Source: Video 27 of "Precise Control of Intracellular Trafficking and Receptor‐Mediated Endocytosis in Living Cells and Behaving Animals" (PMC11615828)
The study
The authors build a system in which one half of an inducible binding pair is put on a vesicle protein and the other half on a cytoskeleton-binding protein, so that a chemical or blue light makes the two halves bind. They test it in cultured cells and in C. elegans.

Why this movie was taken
It tests the light-driven version in a living animal. Transgenic C. elegans express, from a heat-shock promoter, mCh-CIBN-Rab3 (Rab3 targets synaptic vesicles) and EMTB-RFPnano-Cry2 (EMTB binds microtubules); blue light makes CIBN and Cry2 bind. A neuronal GFP marker is also carried but not shown. Six vertical strips show the mCh-CIBN-Rab3 signal in inverted grey (dark = signal): regions of interest #1, #2 and #3 without blue light (-, left three) and #1, #2 and #3 with blue light (+, right three; the matching figure compares before and after 3 min of light). The printed clock runs from 0.0 to 99.6 s, about 0.2 s per frame. The length of the scale bar in the movie is not stated.

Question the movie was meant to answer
How do Rab3-labelled spots behave over time in each region, and does this differ between the strips without and with blue light?

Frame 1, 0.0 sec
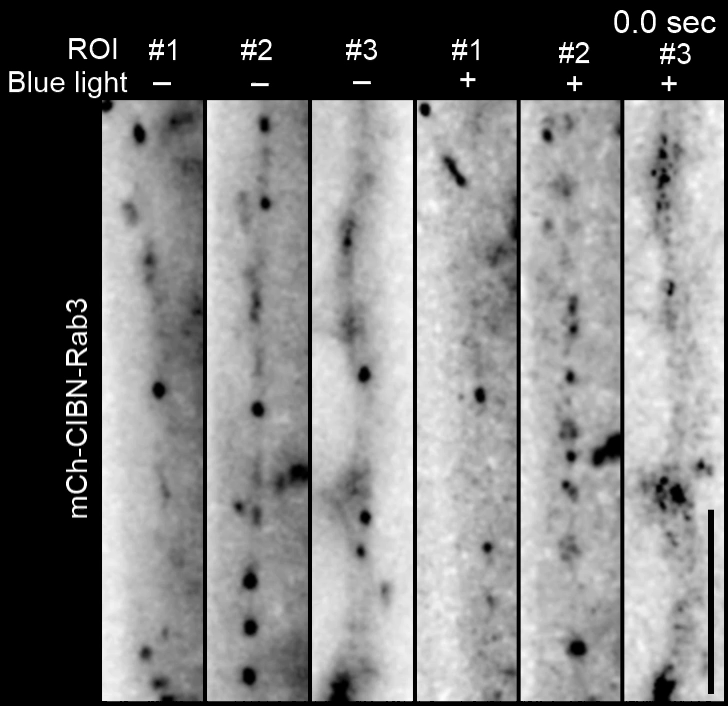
Neurons move synaptic-vesicle material along axonal microtubules: in C. elegans the kinesin-3 motor UNC-104 carries it outward and dynein brings it back (PMC4199485), with stops at presynaptic sites. Rab3, a small GTPase on these vesicles, carries mCherry and CIBN here, while EMTB places Cry2 on the microtubules. Blue light makes Cry2 bind CIBN, which should tether vesicles directly to their tracks. The test is whether that bond holds them against the motors.

Without light, Rab3 sits in compact, dense spots strung along faint lines, as expected for carriers or vesicle clusters within narrow processes. Weaker, elongated smears lie between them; these could be vesicles moving during the exposure, or pools out of focus. After light, regions #1 and #2 still have discrete spots, and region #3 shows fine, sharp specks along bands where its unlit partner is diffuse. Shared landmarks, such as the dense mass at the end of region #3, suggest that each pair shows the same place before and after light.

The specks could be vesicles captured on microtubules or Cry2 clusters, but the lit background is grainier too, so a dim label imaged with more noise could break a smooth band into specks. Only their persistence can tell. Heat-shock expression is not confined to neurons, so some signal may come from other tissue. One frame cannot show which spots are mobile.

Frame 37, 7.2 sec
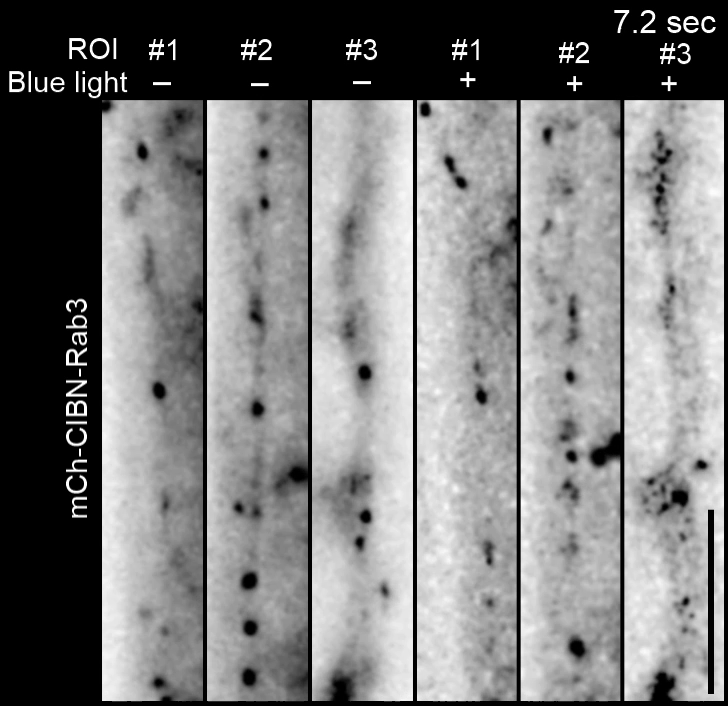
Without light, some Rab3 carriers are being moved along their processes while many others stay parked. In region #1, one dense spot advances toward the middle of the strip, and a second, near the far end, travels the opposite way and dims. In region #2, the outermost spot hardly moves for about 4 s, then crosses just over a third of the gap to its neighbour. Farther along, a loose, elongated body closes onto a small spot within about 3 s. Opposite directions within one strip argue against whole-animal drift and fit motor-driven transport, probably by UNC-104 and dynein. The row of large spots at the other end of region #2 hardly moves, so immobility alone does not prove tethering.

After light, no dense spot makes a comparable run, and the main spots in regions #1 and #2 hold position. Region #3's specks change at random between frames 0.2 s apart, yet over a few seconds they add up to the same smooth bands. They are therefore better read as grain on a dim, stationary structure than as vesicles rearranging. The bands' stillness fits tethering, but seven seconds and few spots make this tentative.

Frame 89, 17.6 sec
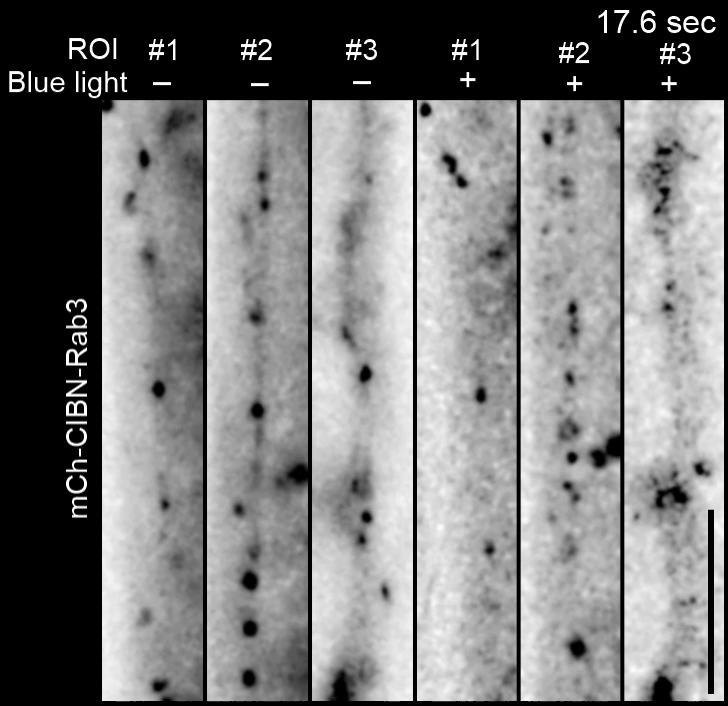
Without light, Rab3 carriers alternate between running and stopping, so a parked spot need not be tethered. In region #2, the outermost spot covers nearly half the remaining distance to its neighbour by about 12 s, then stalls short of it. Between about 8 and 14 s a weaker, elongated carrier leaves a small cluster in the same region and runs to the next dense spot; a smear then appears on that spot's far side, as if the carrier had slid past. From about 13 s, the weaker member of a small pair farther along leaves toward the row of large spots, while its partner stays. In region #3, a faint carrier approaches the isolated large spot, touches it at about 15 s and turns back. Such start-stop motion fits motors engaging, releasing and reversing, or pauses at presynaptic sites. The dense spot that ran earlier in region #1 is now parked.

After light, the main spots in regions #1 and #2 keep their places. One end of region #1's rod steps aside by about half a spot's width at about 7.5 s and returns most of the way by 15 s, the only clear shift there. Region #2's chain and region #3's bands keep the same pattern, apart from frame-to-frame grain. This strengthens the case for confinement, probably by Cry2-CIBN links to microtubules.

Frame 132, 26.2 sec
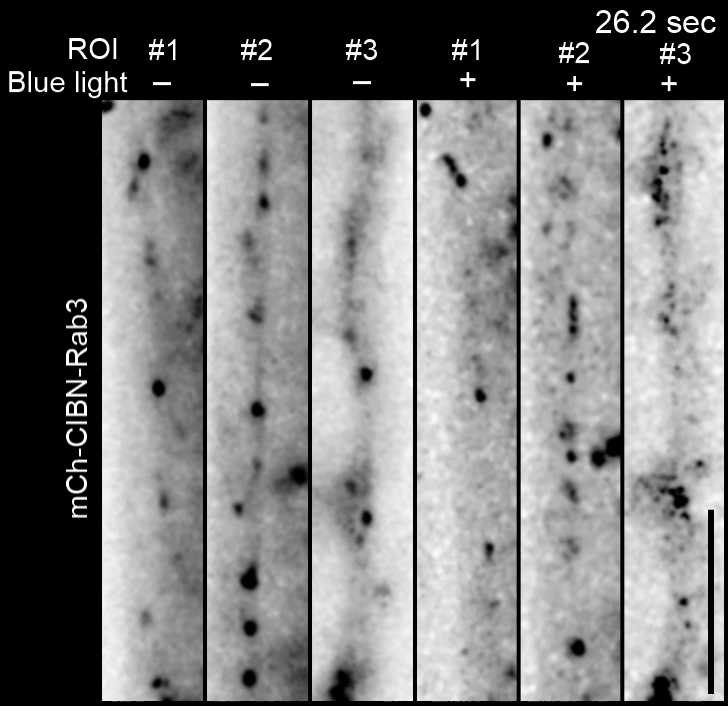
Without light, a small Rab3 carrier in region #2 appears to finish its trip at an established cluster. The weak spot that had been approaching the row of large spots reaches the nearest one by about 19 s, leaving a bulge on its edge that persists. It probably docked or joined a presynaptic vesicle pool, though overlap in projection would look similar. Nearer the outer end of the same region, an elongated smear drifts inward from about 20 s, and just before 26 s the stalled outermost spot starts back the way it came. Most other dense spots stay parked, so transport here is intermittent. In region #3, a small spot between the dense one and the end mass weakens from about 25.5 s without moving, which fits a slight focus change better than a departure.

After light, the main carriers make no run. Region #1's rod and region #2's chain hold the same form and stretch, region #2's outermost spot creeps by only a fraction of its width, and region #3's bands stay as they were. The contrast is between intermittent travel without light and near stillness with it.

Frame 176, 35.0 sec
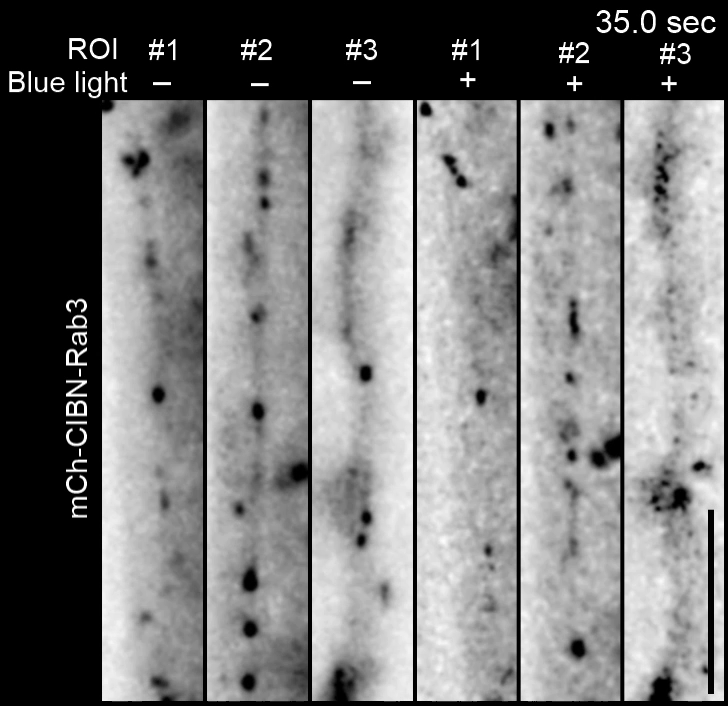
Without light, stalled Rab3 carriers can move again and then return. In region #2, the outermost spot, which had parked near its dense neighbour, is faint and stretched away from it at 26.2 s; within about 3 s it is back, sharp and parked just short of it as before. In region #1, the weaker companion of the outermost dense spot draws alongside over several seconds, leaving a three-lobed group, and the dense spot in the middle of the region shifts inward by about half its width. The first fits a brief motor reversal, and the second fits motor-driven approach followed by capture or a pause, though the lobes could be vesicles overlapping in projection. In region #3, the weakened small spot partly recovers in place, supporting the focus explanation over departure.

After light, region #1's rod and region #2's chain stay put. Region #2's outermost spot does move, shifting toward the outer end by nearly its own width between about 29 and 35 s, so light has not frozen everything. Region #3's outer, middle and larger groups keep the same shape and strength. That steadiness fits vesicles held on their tracks, although stationary, untethered pools would look alike.

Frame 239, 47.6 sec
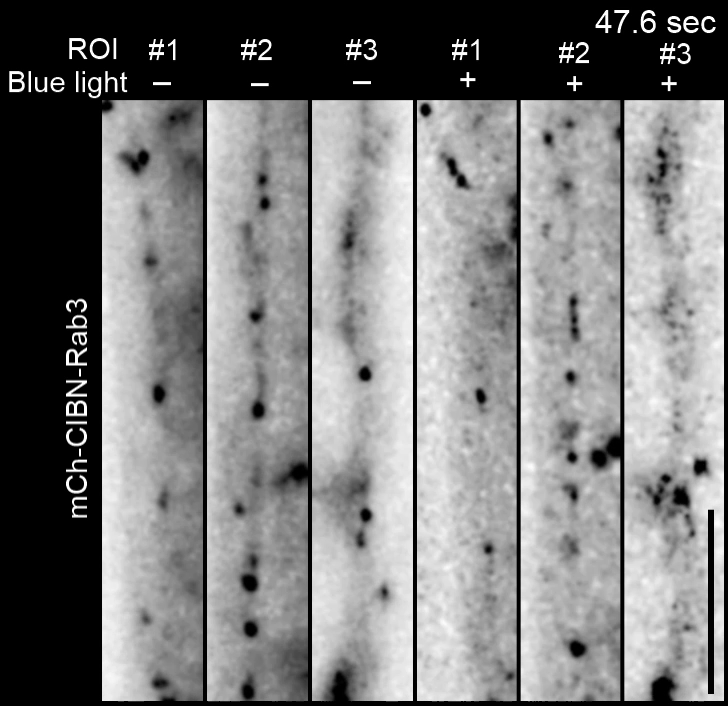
Without light, docking at an established cluster now looks reversible. In region #2, the small Rab3 carrier that reached the nearest large spot stays as a bulge until about 46.5 s, then abruptly stands apart on the side it came from. My suggestion that it joined the vesicle pool therefore weakens: it probably rested beside the cluster, and a motor may have pulled it back. The smear that had lain beyond the next dense spot since about 15 s also disappears near 44–45 s, and a similar smear appears on the near side, probably the same carrier returning past it. The end spot of the row creeps away from its neighbour, so the row is no longer fixed.

After light, the rod in region #1, the chain in region #2 and all of region #3's bands hold their places and form. However, region #2's outermost spot drifts back inward by about as much as it had shifted before, nearly matching the unlit end spot. Slow creep therefore does not separate the conditions; the faster steps and reversals, seen only without light in this interval, do.

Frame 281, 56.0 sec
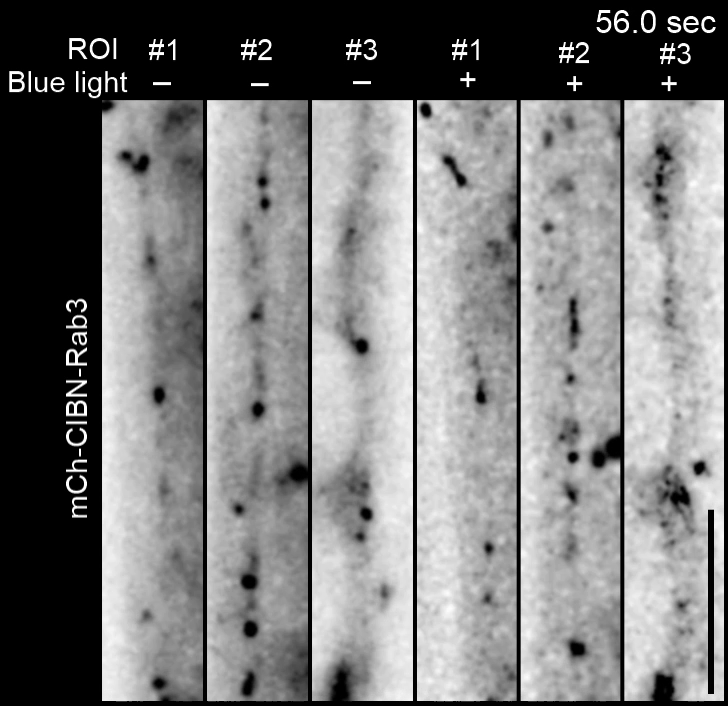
Without light, a dense Rab3 carrier that had sat parked abruptly resumes transport. In region #3, the isolated large spot holds still until about 53.5 s, then speeds up over the next 2.5 s and runs toward the outer end along a thin, faint process. Its neighbours farther along stay put, so tissue drift is unlikely; a motor, UNC-104 or dynein, has probably engaged. The direction alone cannot say which, because microtubule polarity is not shown. In region #1, a small spot beyond the middle also leaves its place at about 50 s. Long-parked unlit carriers can therefore still be mobilised.

After light, no dense spot makes such a run, and region #2's chain, region #1's rod and region #3's bands keep their pattern. A small spot near region #1's middle spot does move: between about 48 and 51 s it closes half the short gap and comes to rest against its larger neighbour. It may be a weakly labelled or untethered carrier, or one whose tether allows a short step. Light thus seems to limit travel rather than abolish all motion. The contrast favours tethering, but the clearest new evidence is one run.

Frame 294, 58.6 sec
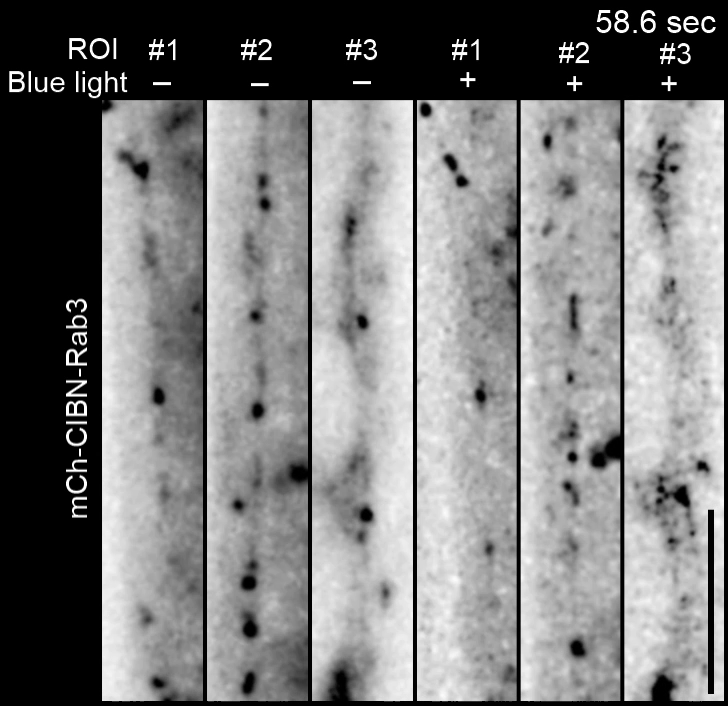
Without light, the Rab3 carrier that resumed transport in region #3 is still travelling toward the outer end, with no reversal. It advances unevenly: a quick step at first, slower progress through the middle and a faster step at the end, while the dense spots farther along stay put. This fits one motor type dominating, with brief hesitations from drag, obstacles or opposing motors. In region #2, a faint body that had left the nearest large spot reaches the next one in the row by about 58 s, so established clusters probably release or pass on small carriers. The small carrier on the row's other side stays a distinct bump close to the large spot, supporting reversible contact rather than fusion. In region #1, the densest lobe of the three-lobed group begins to slide inward from about 57 s.

After light, the main spots still make no comparable run. Region #1's rod and region #2's chain keep their form, and region #3's bands do not change. The small spot that had approached region #1's middle spot remains against it as a slight bulge, so that short approach was real and has ended in a pause, not a continuing trip.

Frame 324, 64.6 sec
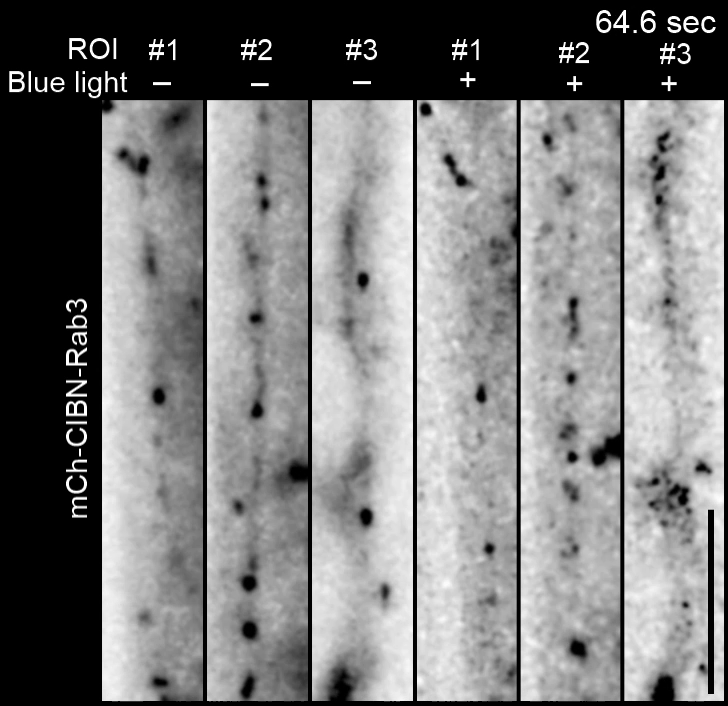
Without light, the Rab3 carrier in region #3 keeps running toward the outer end, then stalls. It moves quickly in the first second, slows, takes another fast step around 62 s and stops by about 64 s, after a run about half as long as the scale bar. No backward step occurs, which still favours one dominant motor; the stop could reflect motor detachment, an obstacle or brief opposition. No dense cluster marks the stopping place, so capture at a presynaptic site is not evident. Farther along, a small spot that had stayed beside the next dense one starts toward it at about 62.5 s and touches it by 64 s, while the dense spot holds still. In region #1, the densest lobe of the three-lobed group swings inward until about 60.5 s, then turns and rejoins the group by the end. That out-and-back trip fits a switch of motor direction, or recoil on a link to the group.

After light, no Rab3 structure moves comparably. Region #1's rod, region #2's chain and region #3's bands stay in place with unchanged form, and the small spot in region #1 stays against its larger neighbour. Stillness in all three regions fits vesicles held on microtubules, though it cannot show the bond itself.

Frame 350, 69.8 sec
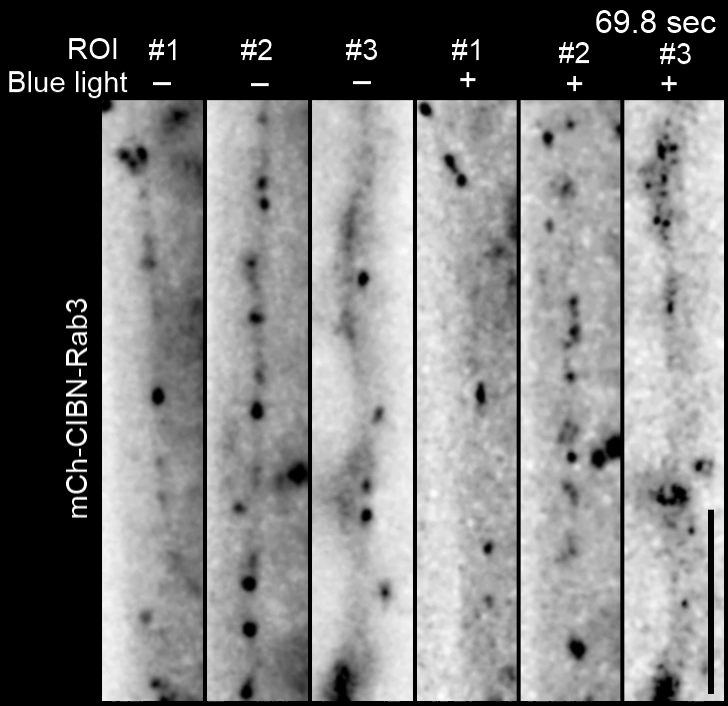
Without light, Rab3 carriers in region #3 now move in opposite directions along the same process, as expected if both UNC-104 and dynein are active. The small spot that had touched the parked dense one overlaps it by about 66 s; at about 68 s a small body draws out on the opposite side and continues outward. It probably slid past on a neighbouring track, although a new vesicle leaving the cluster would look the same. By about 67 s another small carrier becomes visible beyond the isolated large spot and travels inward toward the dense one at a nearly even pace, covering over a quarter of the way by 69.8 s. The isolated large spot stays parked. In region #2, an elongated smear also shifts inward, so weaker carriers are travelling there as well.

After light, nothing makes such a run. The main spots in region #1, the chain in region #2 and the bands and larger cluster in region #3 keep both place and pattern. Confinement fits Cry2-CIBN tethering, but the lit strips are grainier, so the faintest carriers could escape notice.

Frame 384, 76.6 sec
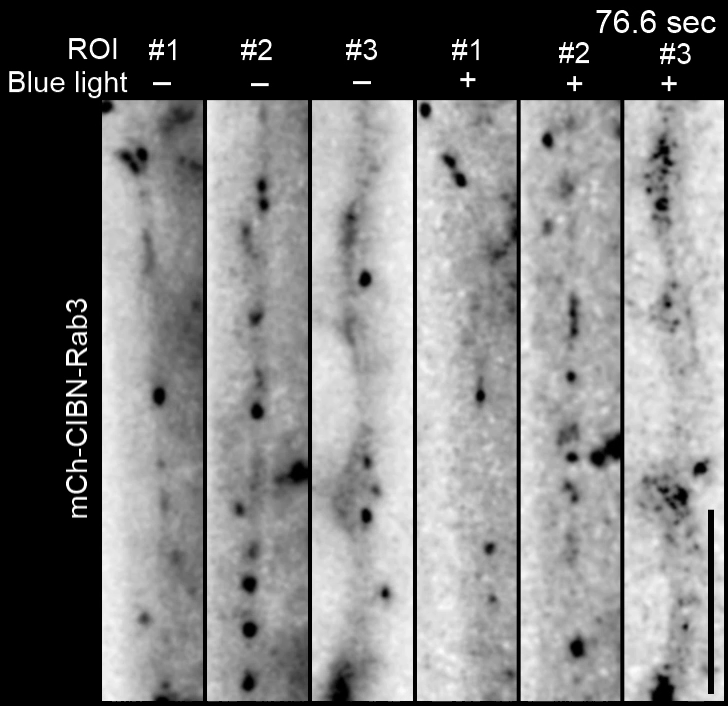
Without light, two Rab3 carriers in region #3 meet head-on and then part. The inbound carrier covers about half its remaining distance to the small body by 71 s, and by 73 s the two form one dense spot just short of the parked cluster. At about 75 s that spot splits into two lying side by side: one moves on outward, while the other rests just short of the dense spot. This argues against fusion. The carriers most simply passed each other on neighbouring tracks, though their overlap hides identities. In region #2, the small carrier beside the row of large spots starts to pull away at about 75.5 s, and the elongated smear nearer the outer end turns back outward. In region #1, a spot near the far end leaves toward that end at about 75 s after a long pause. Motors are thus remobilising cargo in all three unlit regions.

After light, no dense spot travels similarly. Region #1's rod, region #2's chain and region #3's bands and larger cluster keep their pattern. This is consistent with vesicles held on stationary microtubules, though not specific to that cause.

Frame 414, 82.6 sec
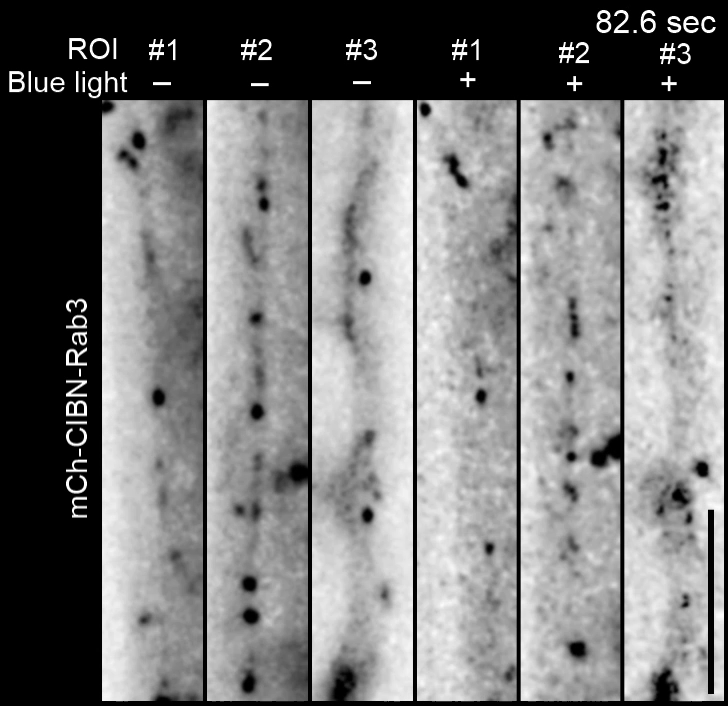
Without light, motors now shift even the established Rab3 clusters. In region #2's row, the middle large spot holds until about 78 s, closes over a quarter of the gap to its neighbour within about a second, then parks, while the other two stay put. The small carrier that had been touching that row completes its trip back beside the weak spot from which it seems to have started: a full reversal, probably a switch between UNC-104 and dynein. In region #3, the body that parted outward from its partner meets a second inbound carrier at about 80.6 s; they overlap briefly, and the outward body then moves on. In region #1, the densest lobe of the three-lobed group pulls away toward the outer end from about 80 s, so that grouping was temporary association rather than lasting capture.

After light, the small spot that had rested against region #1's middle spot steps back at about 77–79 s to where it had been before its approach. Its excursion is short and reversible, unlike the unlit runs. The main spots, region #2's chain and outermost spot, and region #3's bands hold place. The contrast in travel now includes several unlit structures, strengthening the case for tethering without identifying its molecular cause.

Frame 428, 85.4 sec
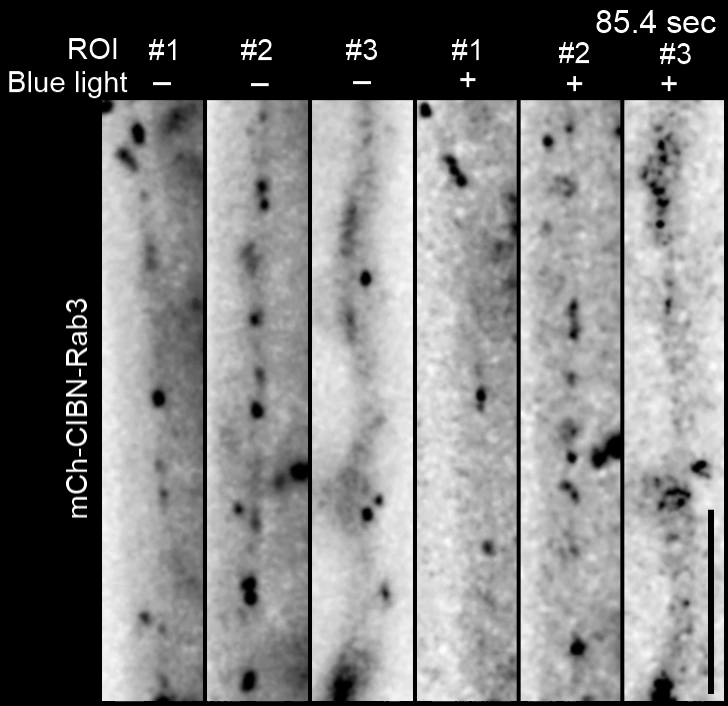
Without light, motors bring one established Rab3 cluster up against another. In region #2's row, the middle large spot, which had parked after its earlier advance, resumes moving toward the same neighbour. It closes the remaining gap in small steps over about 2.5 s until the two touch, while the neighbour hardly moves. Whether they merge or only dock is not yet clear, since earlier contacts here proved reversible. In region #3, the small carrier that had rested faintly near the parked dense spot becomes distinct by about 83.6 s and edges closer, while the outward body keeps moving away. The lobe leaving region #1's group continues outward.

After light, the main spots again hold place: region #1's rod, region #2's chain and region #3's bands are unchanged. Region #2's outermost spot keeps its strength and begins to creep inward near the end of the interval. Confinement without complete immobility still fits Cry2-CIBN tethering best, with a few structures perhaps held less firmly than the rest.

